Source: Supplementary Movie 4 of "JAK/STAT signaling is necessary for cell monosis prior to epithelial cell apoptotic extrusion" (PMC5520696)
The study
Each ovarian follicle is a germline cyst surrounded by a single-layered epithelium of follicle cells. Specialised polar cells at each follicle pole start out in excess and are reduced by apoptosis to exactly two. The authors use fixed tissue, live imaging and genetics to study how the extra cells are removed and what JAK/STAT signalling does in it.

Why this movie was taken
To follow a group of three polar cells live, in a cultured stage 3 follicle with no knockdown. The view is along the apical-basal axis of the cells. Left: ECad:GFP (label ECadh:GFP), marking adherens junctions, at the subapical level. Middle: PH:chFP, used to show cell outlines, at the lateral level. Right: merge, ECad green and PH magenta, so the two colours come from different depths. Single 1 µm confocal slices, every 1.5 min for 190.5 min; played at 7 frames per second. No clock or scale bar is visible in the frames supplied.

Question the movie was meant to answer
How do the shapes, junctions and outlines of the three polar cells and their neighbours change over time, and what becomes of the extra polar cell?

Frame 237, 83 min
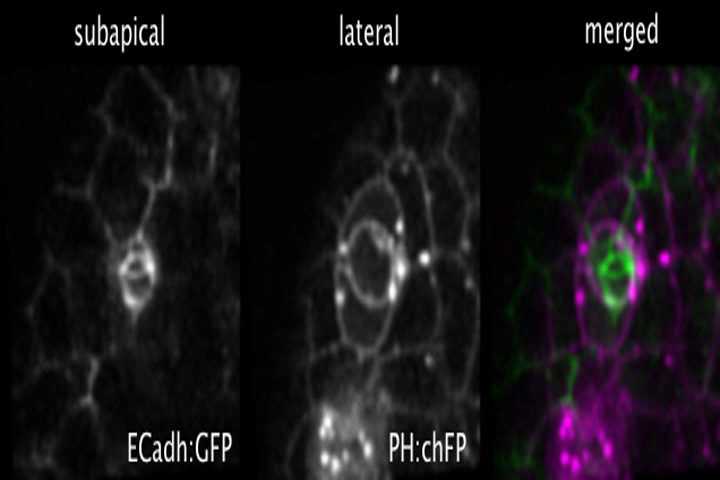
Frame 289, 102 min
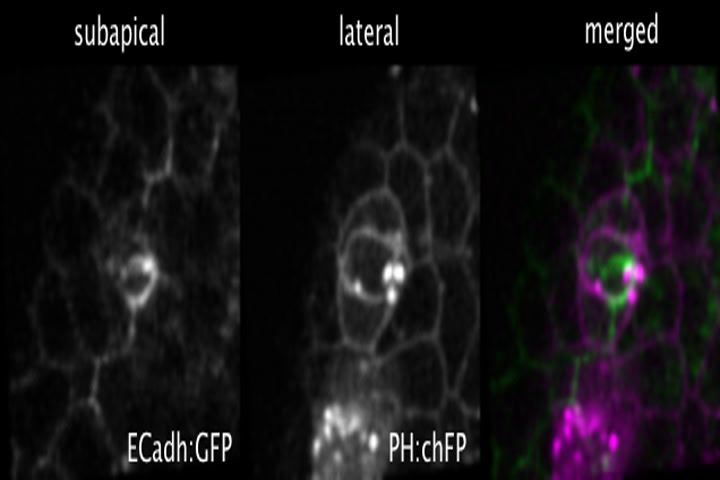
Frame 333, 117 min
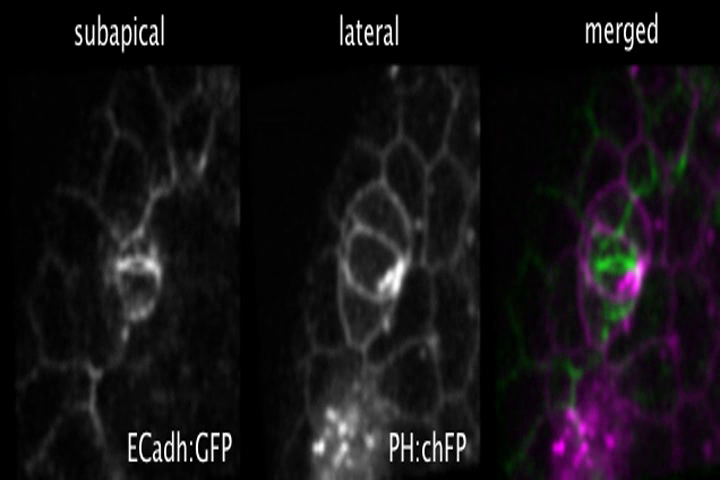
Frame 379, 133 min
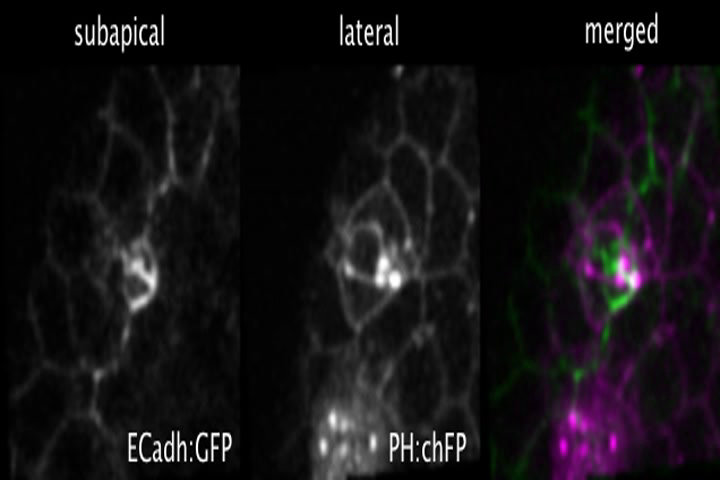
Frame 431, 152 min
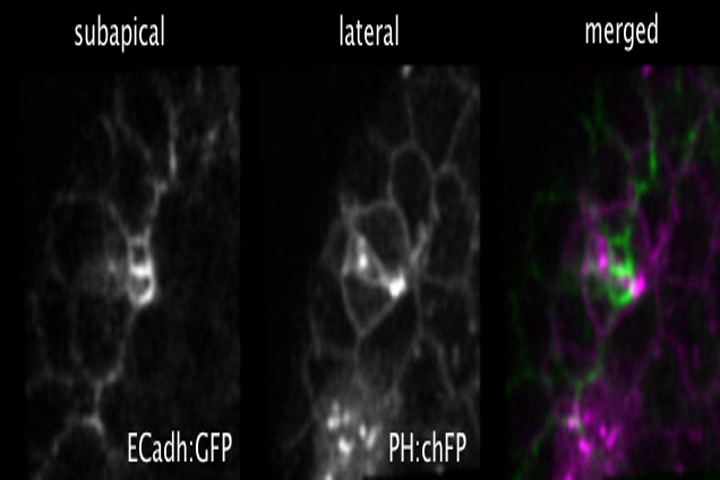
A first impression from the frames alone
The middle cell's apex disappears before its lateral body collapses. Seen: three E-cadherin compartments are resolved at 83-87 min. By 117-129 min there are two loops sharing one thick bar, while the lateral profile stays broad until about 125 min and collapses only at 128-137 min. Inference: apical detachment precedes collapse by roughly 10-40 min, so loss of apical contact may be a step toward death rather than its result. The bar is thick and bright, so it could still hide two closely apposed junctions around a tiny remnant apex. In that case detachment would come later.

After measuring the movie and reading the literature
Spare cell's top seals minutes before it dies
In the one fly egg follicle filmed, the surplus polar cell's small junction ring near its top closes to a line a few minutes before the cell buds off fragments and collapses, as the source paper itself reports from the same movie.

This rests on one polar cell in one follicle. The decisive tests, a z-stack with an apical marker and a live caspase sensor, are not in the supplied material, so the order of events can be judged but not its cause.

The surplus cell sits wrapped between two partners that will survive. At the junction level its E-cadherin outline is a thin lens, clear at 79.5-87 min. A dip inside the bright bar is found in 10 of 11 acquisitions at 51-66 min and 6 of 7 at 79.5-88.5, but in 1 of 13 at 117-135. By eye the slit is open at 115.5 min and gone by 118.5-121.5. The lateral outline keeps its area until about 118.5 min, eases by roughly a fifth by 123, and is below half at 133.5. A side bleb is clear at 126 min, two at 129. Sealing therefore leads blebbing by about 4.5-9 min and collapse by 12-16.5.

Several results weaken the timing. The dip is below threshold at 114-115.5 min, where the eye sees a lens; it last passes at 111, stretching the lags to at most 15 and 22.5 min. It passes once more at 124.5 min. In the late two-cell state it passes in 2 of 9 and 7 of 8 acquisitions, so it is not specific there. Bar width gives no consistent answer. The lens also closed at 90-94.5 min and reopened, which rules out the 40 min value and shows that a closed bar in this slice need not be final. The body's first easing nearly coincides with sealing.

The source paper reports the result from this movie. Figure 4 sets sealing as time zero, corpses at +4.5 and +9 min and collapse by +27; its time zero falls near 121.5 min here. The text gives 3-6 min to protrusion and suggests that completed envelopment may trigger apoptosis. In fixed tissue, death markers appear only in enveloped cells, and with p35 12 of 17 late cells are detached. That makes effector caspases unnecessary for detachment; it does not make detachment the trigger.

'Apical detachment' may also be the wrong name for what closes. The authors say the cell was already detached when filmed, and their fixed images place the lens 0.3 um below the new contact, finer than this 1 um slice.

No independent repeat was available in the three movies opened. The observation is real and already published.

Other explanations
1. Germline contact was lost earlier, so the closing is of a buried lens. For: authors state the cell was already apically detached, 'data not shown'; Fig 2d' and Supp Fig 1c'' show a lens only 0.3 um below the new contact, finer than this movie's 1 um slice. Against: the Fig 4i legend equates detachment with sealing. About 0.6; it changes what is closing, not that it closes first.
2. Unresolved remnant until collapse. For: closure at 90-94.5 min reopens; dip 0.16 at 124.5 min; wider bar by one measure. Against: 12 of 13 acquisitions without dip at 117-135 min; width not larger by the stricter measure; authors call it sealed. About 0.15.
3. Focus or depth change. For: the junction pattern changes level near 27-43 and 99-111 min, and a 0.3 um shift changes the picture in Fig 2d'. Against: both partner loops are sharp at 118.5-129 min. About 0.2 for part of the timing.
4. Apoptosis begins first and closes the apex. For: body area eases at 120-123 min, nearly with sealing; no caspase reporter. Against: fixed-tissue marker and p35 data in the paper. About 0.15.

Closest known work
PMC5520696 (source, opened): same movie, same order, same suggestion that completed envelopment may trigger apoptosis. It gives 3-6 min to blebbing; the first reader gave 10-40 min to collapse. Nothing of the finding is left as new; only the frame-by-frame dip values and the transient closure at 90-94.5 min are additions.
PMC9473917 (opened by passages): same group, E-cadherin needed for polar cell apoptosis; no sealing times in the passages read.
PMC9233712 (opened by passages): pupal notum, caspase activation precedes apical constriction; different tissue and opposite order.

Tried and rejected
Watershed for lateral area over-segmented. Sharpest-profile kymograph locked onto tilted walls. First dip measure picked up neighbouring walls, replaced by a bar-restricted one that is itself unreliable late. Template matching of Movie 5 gave no output; compared by eye. First script failed on import.

